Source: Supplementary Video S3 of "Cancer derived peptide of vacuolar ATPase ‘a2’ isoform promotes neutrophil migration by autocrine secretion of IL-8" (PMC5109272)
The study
The authors isolate neutrophils from the blood of healthy adult volunteers, treat them in culture with a2NTD, a recombinant peptide from the a2 isoform of vacuolar ATPase (a proton pump found on cancer cells), and test how the cells respond.

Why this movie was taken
It is the vehicle control of the live-imaging experiment. The neutrophils received only PBS, the solvent for a2NTD; companion movies show resting cells before treatment and cells given 1 μg/ml a2NTD. Cells sit on glass-bottom dishes coated with 0.2% gelatin. Single greyscale panel labelled "Control", filmed on an Olympus FV10i-LIV microscope (600x, 1.8x zoom); no fluorescent marker is mentioned, and the image looks like phase contrast. The printed clock runs from 0 to about 38 min; about 59 distinct images suggest roughly 40 s between them (inferred, not stated). No scale bar.

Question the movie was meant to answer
What do the shape, attachment and position of neutrophils do over time when only the vehicle is added?

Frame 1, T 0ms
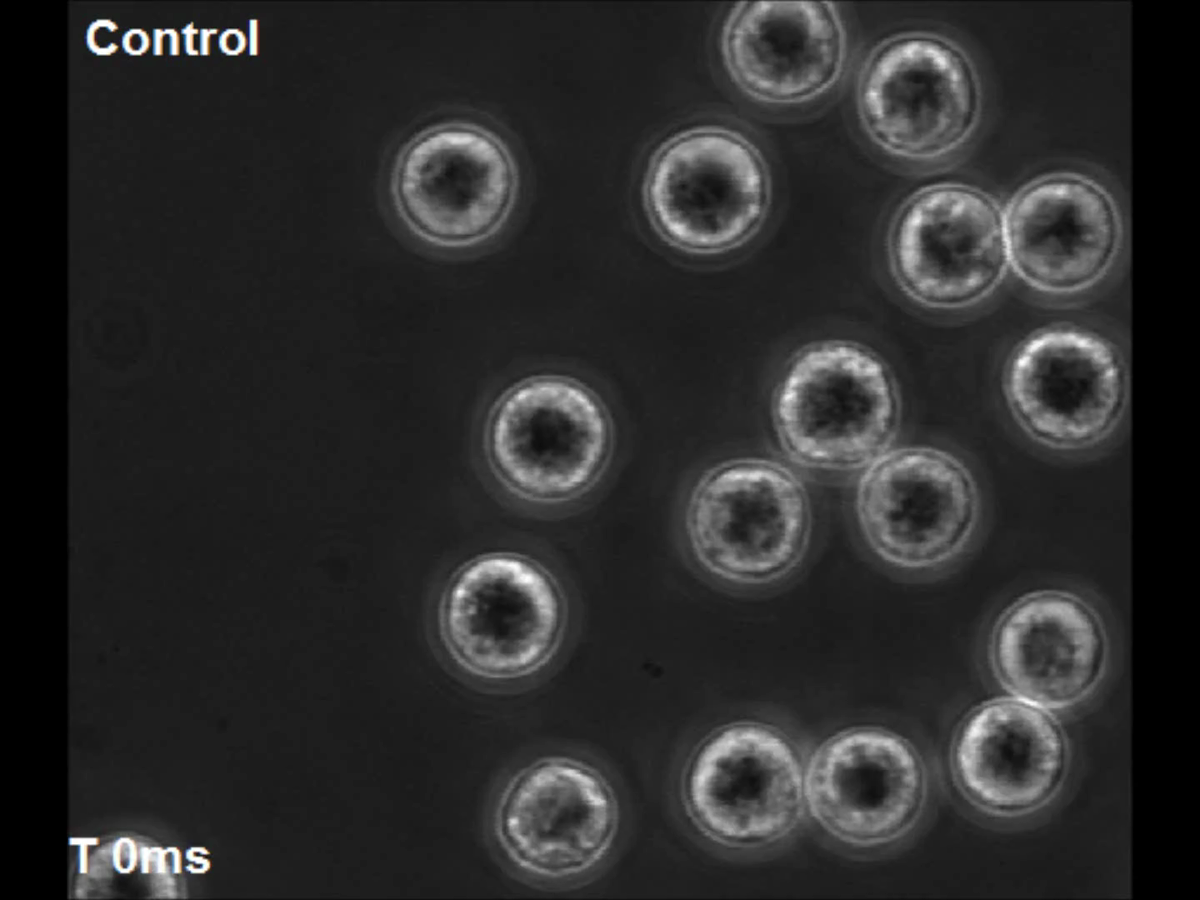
These are human blood neutrophils, short-lived white cells that circulate as spheres and patrol for infection. Each carries a lobed nucleus and many granules inside a cortex of actin and myosin, under a membrane with slack held in folds. In work elsewhere, chemoattractants, cytokines or adhesive surfaces activate β2 integrins and Rac-driven actin assembly, so the cell grips, flattens, pushes out a lamellipodium and crawls behind it, with a contractile uropod at the rear. The companion movie asks whether a2NTD triggers such a response. This one asks what neutrophils do on gelatin with PBS alone, since isolation, glass and handling can themselves prime them.

At the start the cells look quiescent. All of the roughly eighteen neutrophils are nearly circular with smooth, continuous edges, and none shows a lamellipodium, uropod or elongated axis, so cortical tension appears even around each cell. Their bright halos suit tall, little-spread bodies; the mottled interior is probably granules and nucleus, but the lobes cannot be resolved through such a thick sphere. Several neighbours touch while keeping their round outlines, which could mean weak adhesion or simply chance settling. One frame cannot show whether they are attached to the gelatin or merely resting on it.

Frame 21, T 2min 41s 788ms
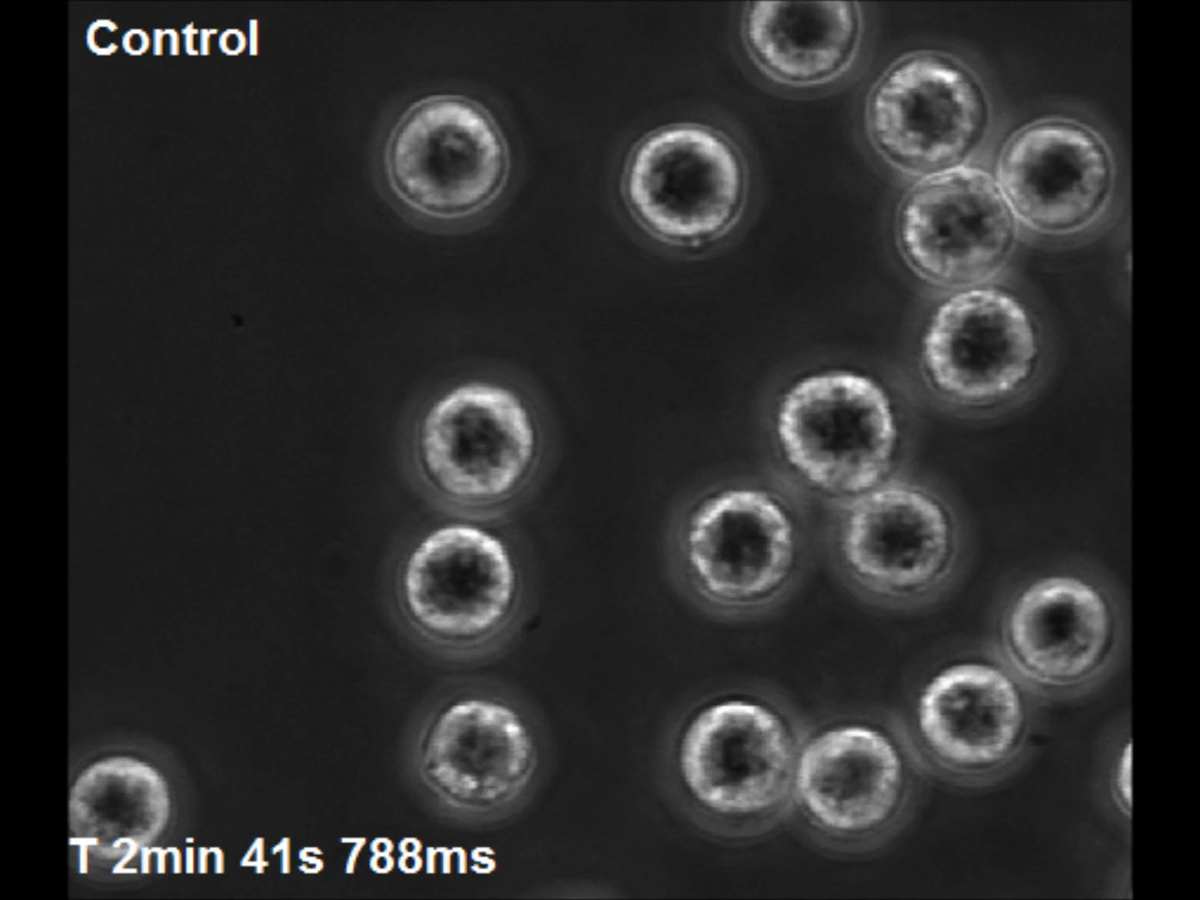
The neutrophils remain unpolarised but change position, which suggests that most rest on the gelatin without firm attachment. In under three minutes a typical cell shifts about a quarter of its diameter, and two travel over 0.8 of a diameter, all while staying round, with no visible lamellipodium, uropod or flattening. Neighbours move in different directions and at different times, so stage drift alone cannot explain it. Crawling neutrophils could easily cover this distance, but they normally polarise to do so. More likely, thermal jostling and a slow drift of the medium or stage move these loosely held spheres.

Cell–cell contacts last through this interval although the cells move. The trio near the middle shifts together, against the direction most other cells take, and one member of the upper pair pivots around its partner without visibly parting, while other neutrophils join that group. Weak cell–cell adhesion could do this, but so could coincidence over so short a time. The rims look narrower and the cells slightly smaller, which probably reflects focus rather than shrinkage.

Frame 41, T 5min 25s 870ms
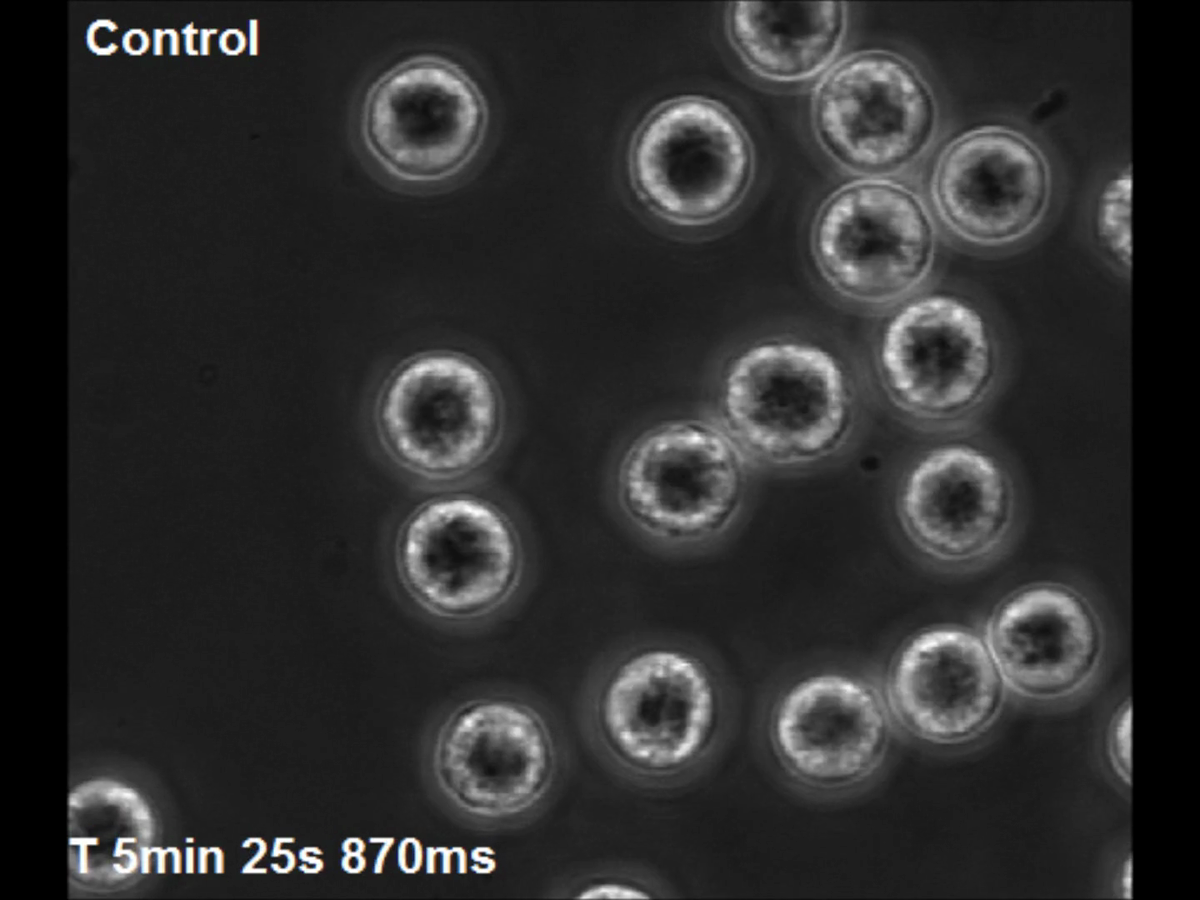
The neutrophils stay rounded and unpolarised, while their neighbourhoods rearrange as if neither gelatin nor other cells hold them strongly. Contacts break cleanly: by about 4 min, one member of the central trio has moved away from its two partners, and the touching pair near the bottom has separated. I see no stretched membrane or trailing tether where they parted. Whatever kept the trio moving together was therefore weak, or their joint movement was a coincidence.

Other neighbours come together. The remaining central pair closes up, as do two cells in the lower row, while the upper cluster shifts sideways mainly after 4 min and loosens internally. Most cells share a slight drift in the last 80 s, but each adds its own displacement in its own direction. A slow common drift plus thermal jostling and chance collisions fits this better than chemotaxis, although one cell is slightly oval. The granular interior also changes pattern within smooth outlines, perhaps because the cells turn, though granule movement or focus could contribute. After over 5 min, PBS and handling have not produced visible spreading.

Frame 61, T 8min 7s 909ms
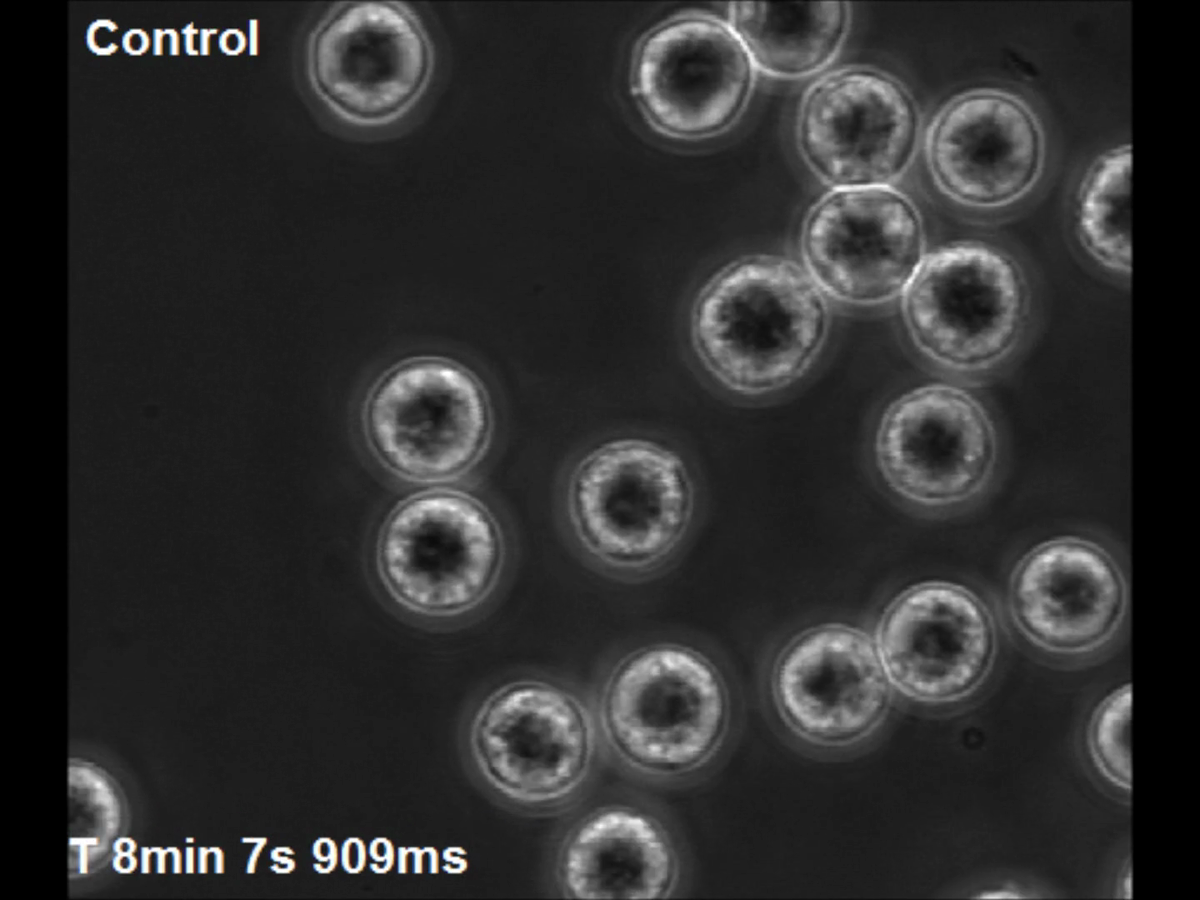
The neutrophils remain quiescent spheres, making and losing contacts without any lasting change of shape. The oval cell in the lower row is nearly circular again by about 6 min 45 s, so its elongation was probably a brief deformation or tilt rather than the start of polarity. Contacts remain reversible: the pair on the left draws apart, then touches again, while two cells below the upper cluster meet and part within the interval.

The cluster grows as two neutrophils come to flank one member that hardly moves. Most others share a net directional drift of about a quarter of a diameter, while a few stay nearly in place. Thermal jostling on top of a slow, uniform drift gives this spread of distances without any difference in grip, because a random step can cancel the drift in one cell and add to it in the next. Some cluster contacts now look short and straight, perhaps where soft cortices press together, though overlapping phase halos could also brighten and sharpen them. By 8 min, PBS has still triggered no lamellipodia or spreading.

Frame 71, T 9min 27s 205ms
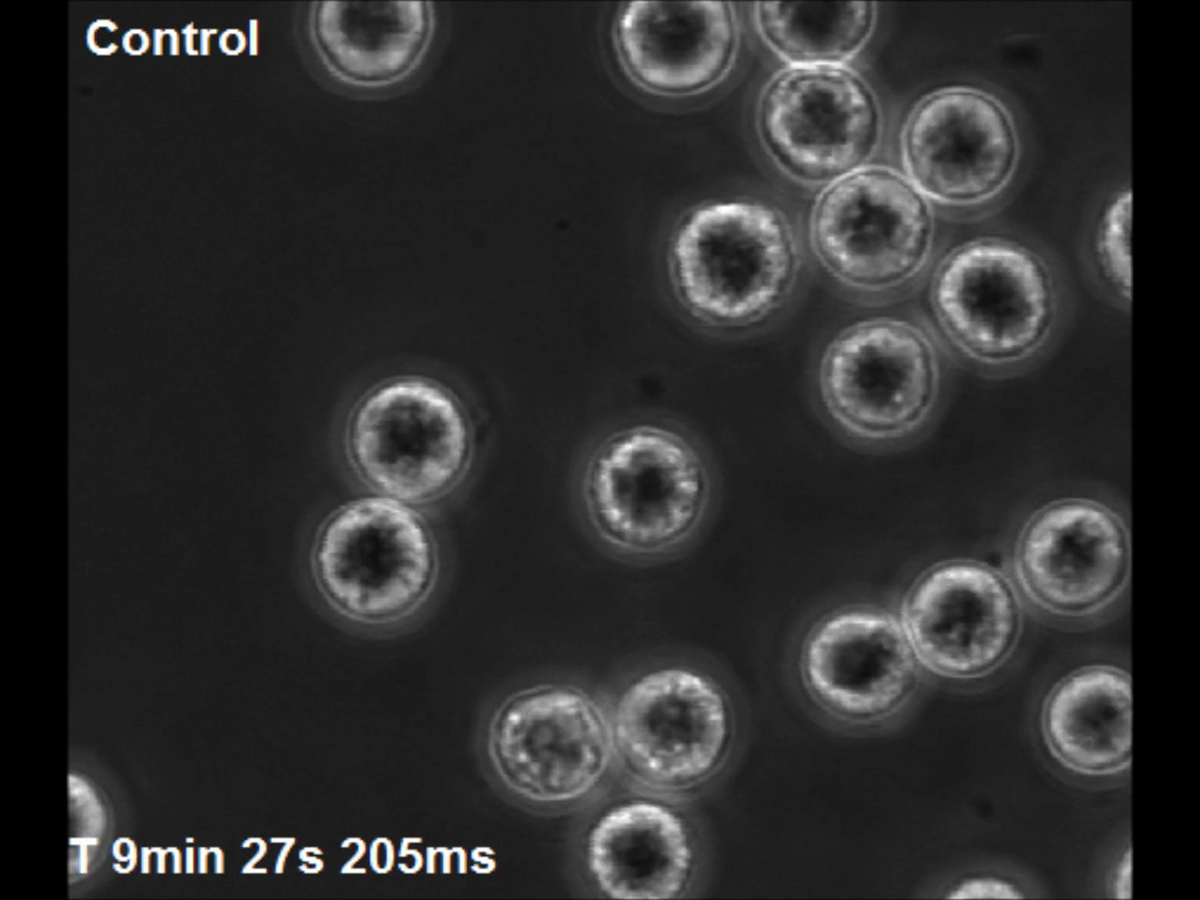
The neutrophils are still unpolarised spheres that exchange neighbours, so contact with another cell neither holds them nor triggers spreading. The two cells that had come to flank the nearly stationary cluster member have both pulled away, while another neighbour now touches it. At the top of the cluster, one touching pair separates as one of its cells meets a different partner.

The short, straight contact on the stationary cell has become curved as its partner slid around it. If the soft cortices had flattened there, they recovered within about 80 s; changing halo overlap remains possible. The left pair likewise pivots while staying close, which could be a weak, slippery association or just chance.

The cell below the cluster moves about three-quarters of a diameter without a leading edge, again probably by passive displacement. In one lower-row cell the dark centre gives way to coarse mottling. The same cell looked coarse at the start and acquired a dark centre by about 5 min, so the change reverses, as expected from turning or a change in height rather than degranulation.

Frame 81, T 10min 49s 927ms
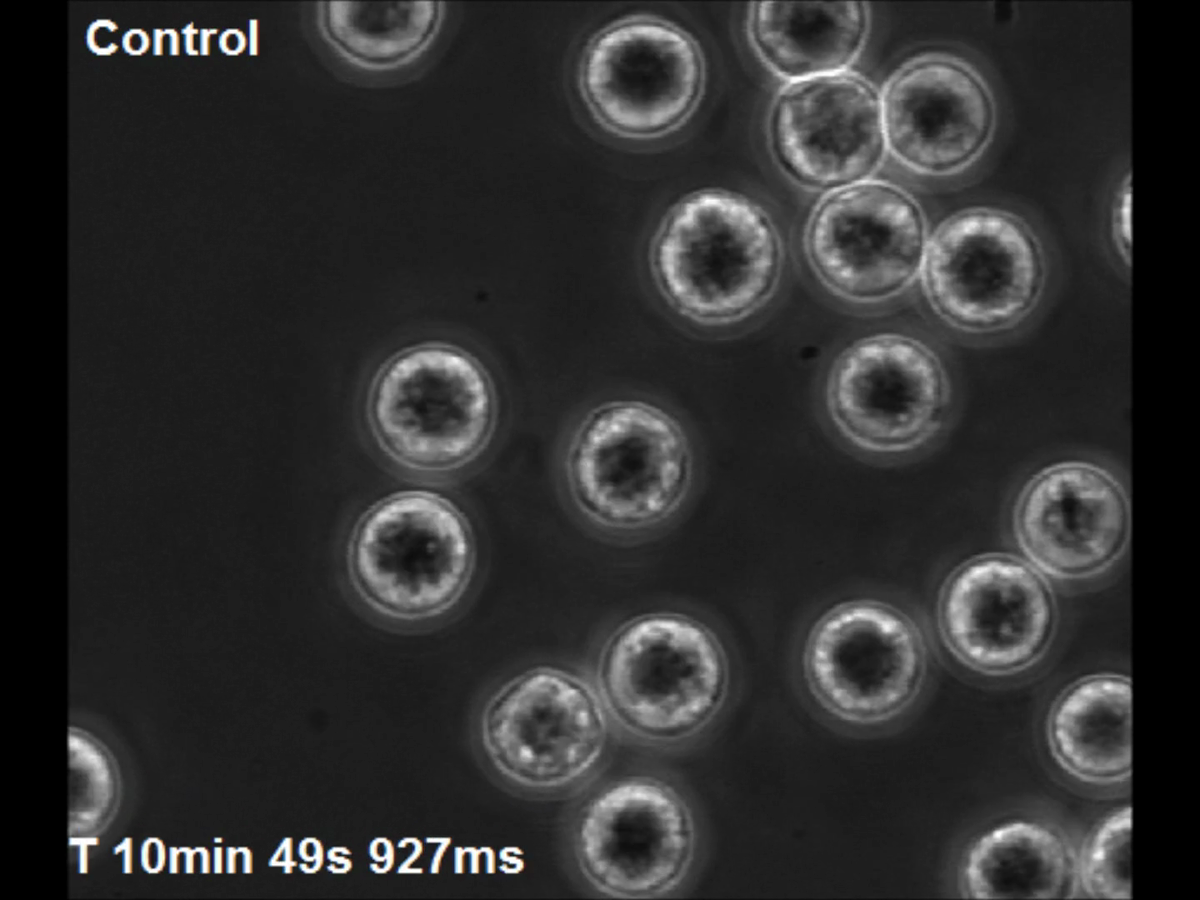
The neutrophils remain unpolarised and keep swapping partners, while the upper cluster becomes more compact. The stationary member loses one neighbour and gains another from its side. The departing cell meets the member above, which now touches three cells and looks slightly polygonal, with short, straight borders. Soft cortices pressing together probably shape these borders, though halo overlap may exaggerate them. Weak adhesion may help hold the group, but cells still change partners within 80 s.

Elsewhere, the left pair separates with smooth, rounded edges and no visible tether. On the right, the middle of three cells leaves one partner and touches the other, without an obvious leading edge. These moves still fit passive displacement better than crawling.

The mottled lower-row cell keeps its coarse interior and now has a faintly angular outline, while its close neighbour stays smooth with a dark centre. It has not widened, so local cortical change or slight flattening is possible, but spreading is not established.

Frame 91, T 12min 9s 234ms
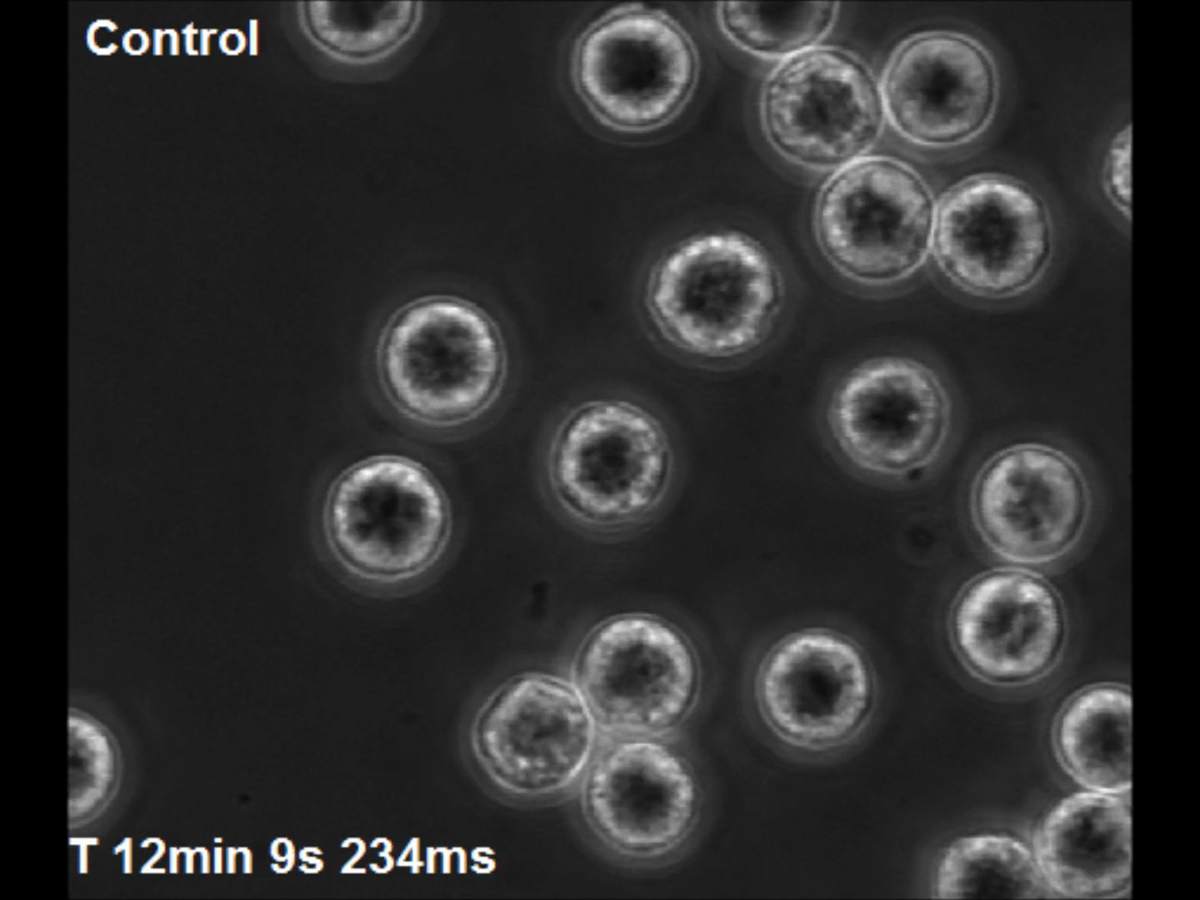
The neutrophils are still unpolarised spheres, and the upper cluster holds together for this short interval. Its five cells keep all their contacts for about 80 s as the group shifts, while the free cell beside it moves the opposite way. Weak adhesion between the cells could explain this. However, several unattached neutrophils, including the left pair, move as far in the same direction, so shared drift and chance are enough. The contacts are not rigid: the top member pivots around its partner, and the formerly polygonal cell rounds up again, so its straight borders probably reflected reversible pressing of soft cortices.

In the lower row, a third neutrophil closes on the mottled cell and its neighbour to form a compact trio. The mottled cell keeps its slightly angular edge without widening or extending a lamellipodium, so it still gives no clear sign of spreading.

The right-hand pair swings around its contact, and both interiors change pattern, as expected if the cells turn. The left pair drifts further apart. At 12 min, PBS has produced mixing and loose clustering, but no visible activation.

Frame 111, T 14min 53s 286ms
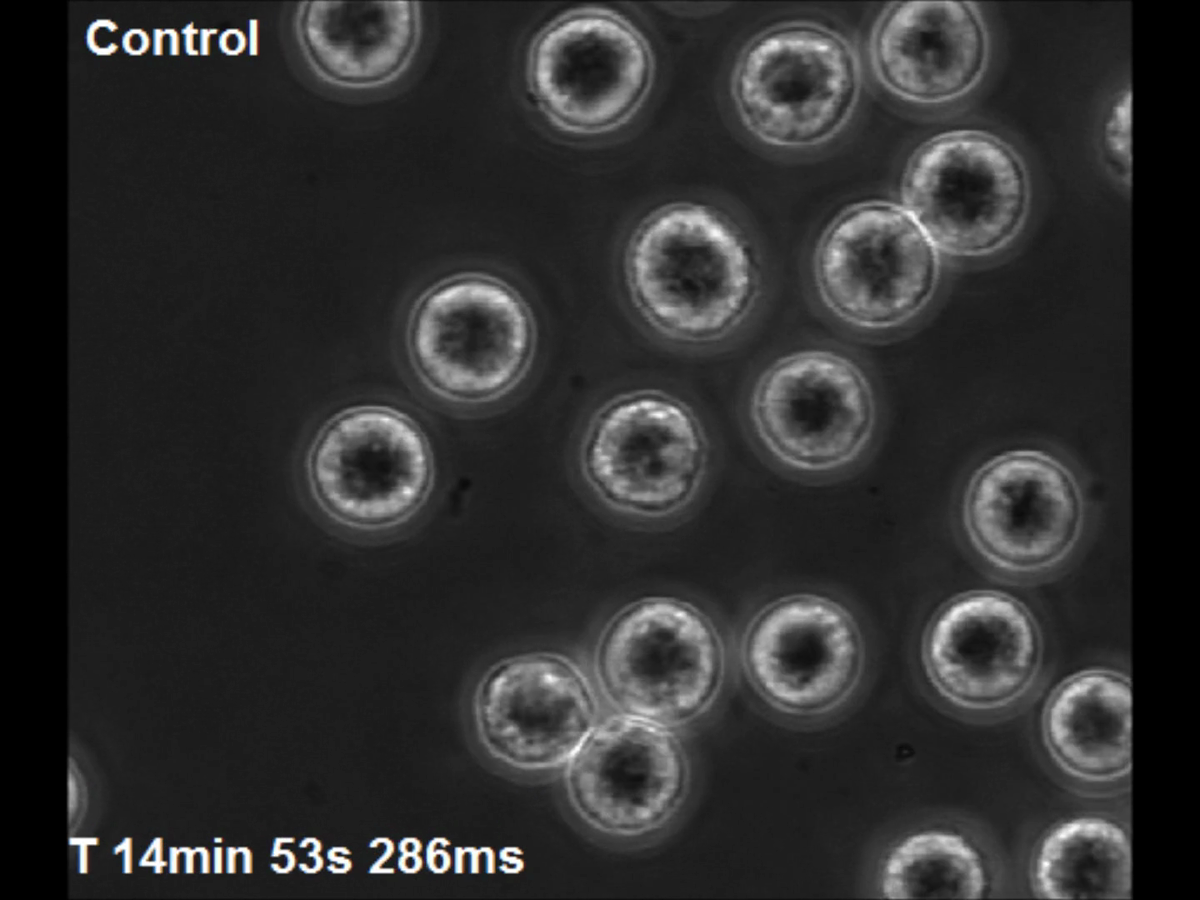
The neutrophils remain unpolarised spheres, and most of their recent clustering dissolves, so the contacts were probably weak. The upper five-cell group splits by 13 min 31 s: its top member leaves the field, the next two cells move off with a gap between them, and only the lower pair stays together. The surviving pair first forms a straight border, then one cell swings around its partner without letting go, as expected if soft cortices press together while the contact can still slide.

The bottom-right trio and the right-hand pair also separate, with no visible tether. Two central cells approach from opposite directions, so each cell's own random displacement can outweigh the slow drift they share. The lower-row trio persists as one member slides between the others. Its mottled cell is rounder and has partly regained a dark centre, favouring rotation or a height change over spreading or degranulation. PBS has still not triggered visible activation.

